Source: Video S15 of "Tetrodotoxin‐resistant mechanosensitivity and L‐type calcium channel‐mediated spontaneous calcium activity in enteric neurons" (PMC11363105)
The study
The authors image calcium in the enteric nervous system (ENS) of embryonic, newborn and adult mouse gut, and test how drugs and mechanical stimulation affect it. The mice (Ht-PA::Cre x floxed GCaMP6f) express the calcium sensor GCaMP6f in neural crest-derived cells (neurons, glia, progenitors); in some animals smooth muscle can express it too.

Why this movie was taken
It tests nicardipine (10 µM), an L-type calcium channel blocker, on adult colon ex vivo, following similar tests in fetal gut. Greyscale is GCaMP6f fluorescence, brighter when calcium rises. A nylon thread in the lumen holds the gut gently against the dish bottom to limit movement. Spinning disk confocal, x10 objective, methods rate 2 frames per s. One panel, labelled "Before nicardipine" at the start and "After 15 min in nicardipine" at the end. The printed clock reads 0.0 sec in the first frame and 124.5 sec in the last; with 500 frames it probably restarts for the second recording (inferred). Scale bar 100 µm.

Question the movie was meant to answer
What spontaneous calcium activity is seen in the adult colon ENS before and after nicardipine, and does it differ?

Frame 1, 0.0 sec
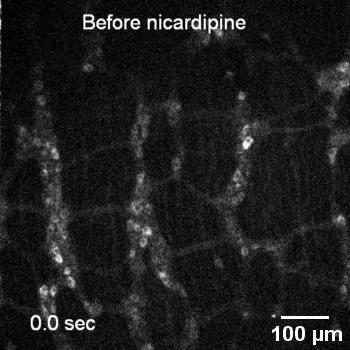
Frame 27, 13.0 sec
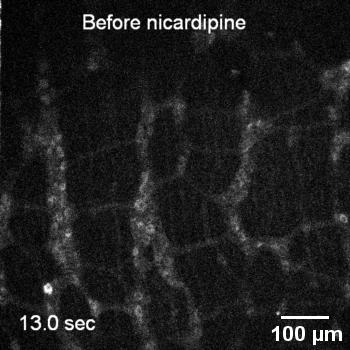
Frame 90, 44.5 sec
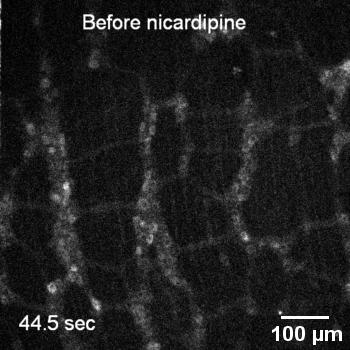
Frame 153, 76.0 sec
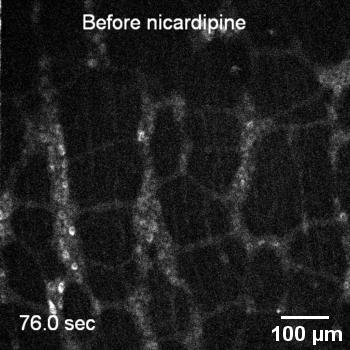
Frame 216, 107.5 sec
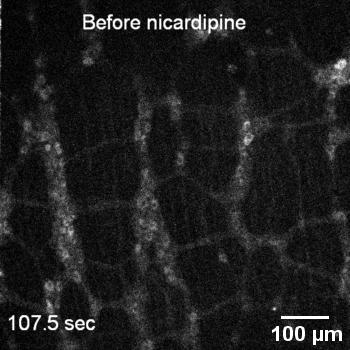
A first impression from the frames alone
Neighbouring active cells in one ganglion chain appear to differ in sensitivity to nicardipine. Seen: before the drug, the high pair is among the most active (very bright at 0 and 85.5 s, both bright at 107.5 s, with repeated upper-cell flashes). In nicardipine, a well-defined cell lies where the shift of the third-ganglion tip predicts part of this pair. The sampled frames show it visible and nearly steady, with no flare like those before. Notes report that the strand cells below keep firing at a similar rate. Inference: a matched comparison in the same ganglion chain suggests cell-specific dependence on L-type channels or on stretch, and the pair's visibility makes complete loss of focus a weaker explanation. Cell identity after the shift is not certain.

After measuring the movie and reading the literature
Two gut cells still flash under nicardipine
In one mouse-colon recording, two cells on a nerve strand (2 of 2) kept giving brief calcium flashes in a calcium-channel blocker while a bright pair in the ganglion above became nearly steady, but whether the two kinds of cell truly differ in drug sensitivity depends on how brightness is normalised.

What could not be tested comes first: there is no vehicle, washout or time control, only one field, and no way to separate channel block in a cell from loss of input or stretch.

The first reader noted that a bright pair in the third ganglion becomes steady in nicardipine while two cells on the strand below keep firing. The tissue moved about 125 µm between recordings, so I registered it by ten branch points without using cells. Both strand positions (2 of 2) hold a cell that flashes in the drug: about 10-12 flashes before and 10 after for the two together, with the same fast decay but smaller size. Cell 1 rose from 1-2 to 3; cell 2 went from 6 large events (9-10 in all) to 7. Neither pair position flares. The upper pair cell is well matched; the lower is 8 pixels off and may be another cell.

Does this show different sensitivity? Measured the same way, relative to baseline, 78% and 46% of the strand signal remains against 20% and 26% of the pair's. In plain grey levels the figures are 46% and 23% against 14% and 22%. Strand cell 2 and the lower pair cell then lose the same share. The strand baseline halved, and I cannot say whether by focus or biology, so I cannot choose between the two measures. Part of the contrast may simply be that tall, isolated flashes stay visible when all signals shrink, while slow fluctuation sinks toward noise. The pair's quietness is not focus loss alone, since half-size traces would have been detected.

Nor are the strand cells the only survivors. Peaks fell about eightfold per unit of tissue, with different tissue thresholds, yet 24 boxes still had two or more, and a spot at the left junction flickered more than before. A strict detector went from 30 shared-field sites to 1, but missed one strand cell, and weakening the earlier signal fourfold alone would leave 4.

The paper reports activity 'almost completely abolished' with a small pooled remainder. Its figure 5d shows this field; the after-drug still at 38.0 s falls between the strand flashes. Fetal nicardipine movies (2 of 5 opened) also keep residual sites, unmatched.

The nearest known result is that nifedipine leaves a shrinking fraction of matched cholinergic neurons responding, more weakly, in mouse colon. What is left as new is a single example of two spontaneously flashing cells that persist. Uneven residual activity is shown; a cell-specific cause is an open inference.

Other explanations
1. Uniform drop in signal size, with signal type deciding visibility (0.4). FOR: grey-level losses of strand 2 and the lower pair cell match (23% and 22% left). AGAINST: relative measures and strand 1 (46-78% left).

2. Loss of synaptic or stretch drive to the pair, strand cells firing on their own (0.3). FOR: pair activity is slow and irregular; the field moved 125 µm with up to 14% apparent stretch. AGAINST: strand cells moved too; no direct test.

3. Intrinsic difference in L-type dependence (0.2). FOR: smaller flashes at kept rate would fit partial loss of calcium entry. AGAINST: no marker, dose series or agonist.

4. Vehicle, bleaching or rundown in 15 min (0.15, may overlap). FOR: the two strand cells were the top two flash sites before. AGAINST: cell 1 showed no fewer flashes; cell 2 went from 6 large (9-10 in all) to 7, so slight slowing is possible.

5. Wrong identity: strand 0.15, lower pair 0.45. AGAINST: landmark fit; no nearby candidate flares.

6. Focus loss as sole cause of the pair's silence (0.05). AGAINST: the candidates stay sharp, and half-size traces would have been seen.

7. Strand cells are glia (0.15). AGAINST: decay to about 60% in 0.5 s. No marker.

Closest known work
PMC11937701 (opened, passages) is nearest: in mouse colon, nifedipine 0.5 µM left 73%, 58% and 25% of matched cholinergic neurons responding at 5, 15 and 30 min, with smaller responses. Same: some neurons persist, with reduced size, under a dihydropyridine. Differs: evoked responses. Left as new here: only one example of 2 cells with spontaneous flashes persisting beside a quietened pair.

PMC7418536 (opened, passages): viscerofugal bursts persist in 3 µM nicardipine in mouse colon; nerve recording.

PMC8365335 (opened, passages): a P/Q- and N-type blocker cuts spontaneous transient frequency by 63%; no dihydropyridine result in those passages.

PMC4639702 (opened, passages): L-type blockers used to still the gut introduce artefact.

Rodriguez-Tapia 2016, cited by the source, could not be opened.

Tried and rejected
Rejected: focus loss as sole cause of the pair's silence; strand flashes as scale-bar artefact, since they are soma-sized with reproducible decay, though bar edges do show after alignment. Withdrawn from my first draft: that nearly every cell was stilled apart from the two strand cells (24 boxes still had at least 2 peaks); that the busier strand cell did not slow (9-10 events to 7 with small ones counted); that the cells that dimmed most kept firing (I did not rank all cells). Not accepted alone: the strict detector, which missed strand cell 2. Not supported: isolated flashes surviving as a field-wide rule.

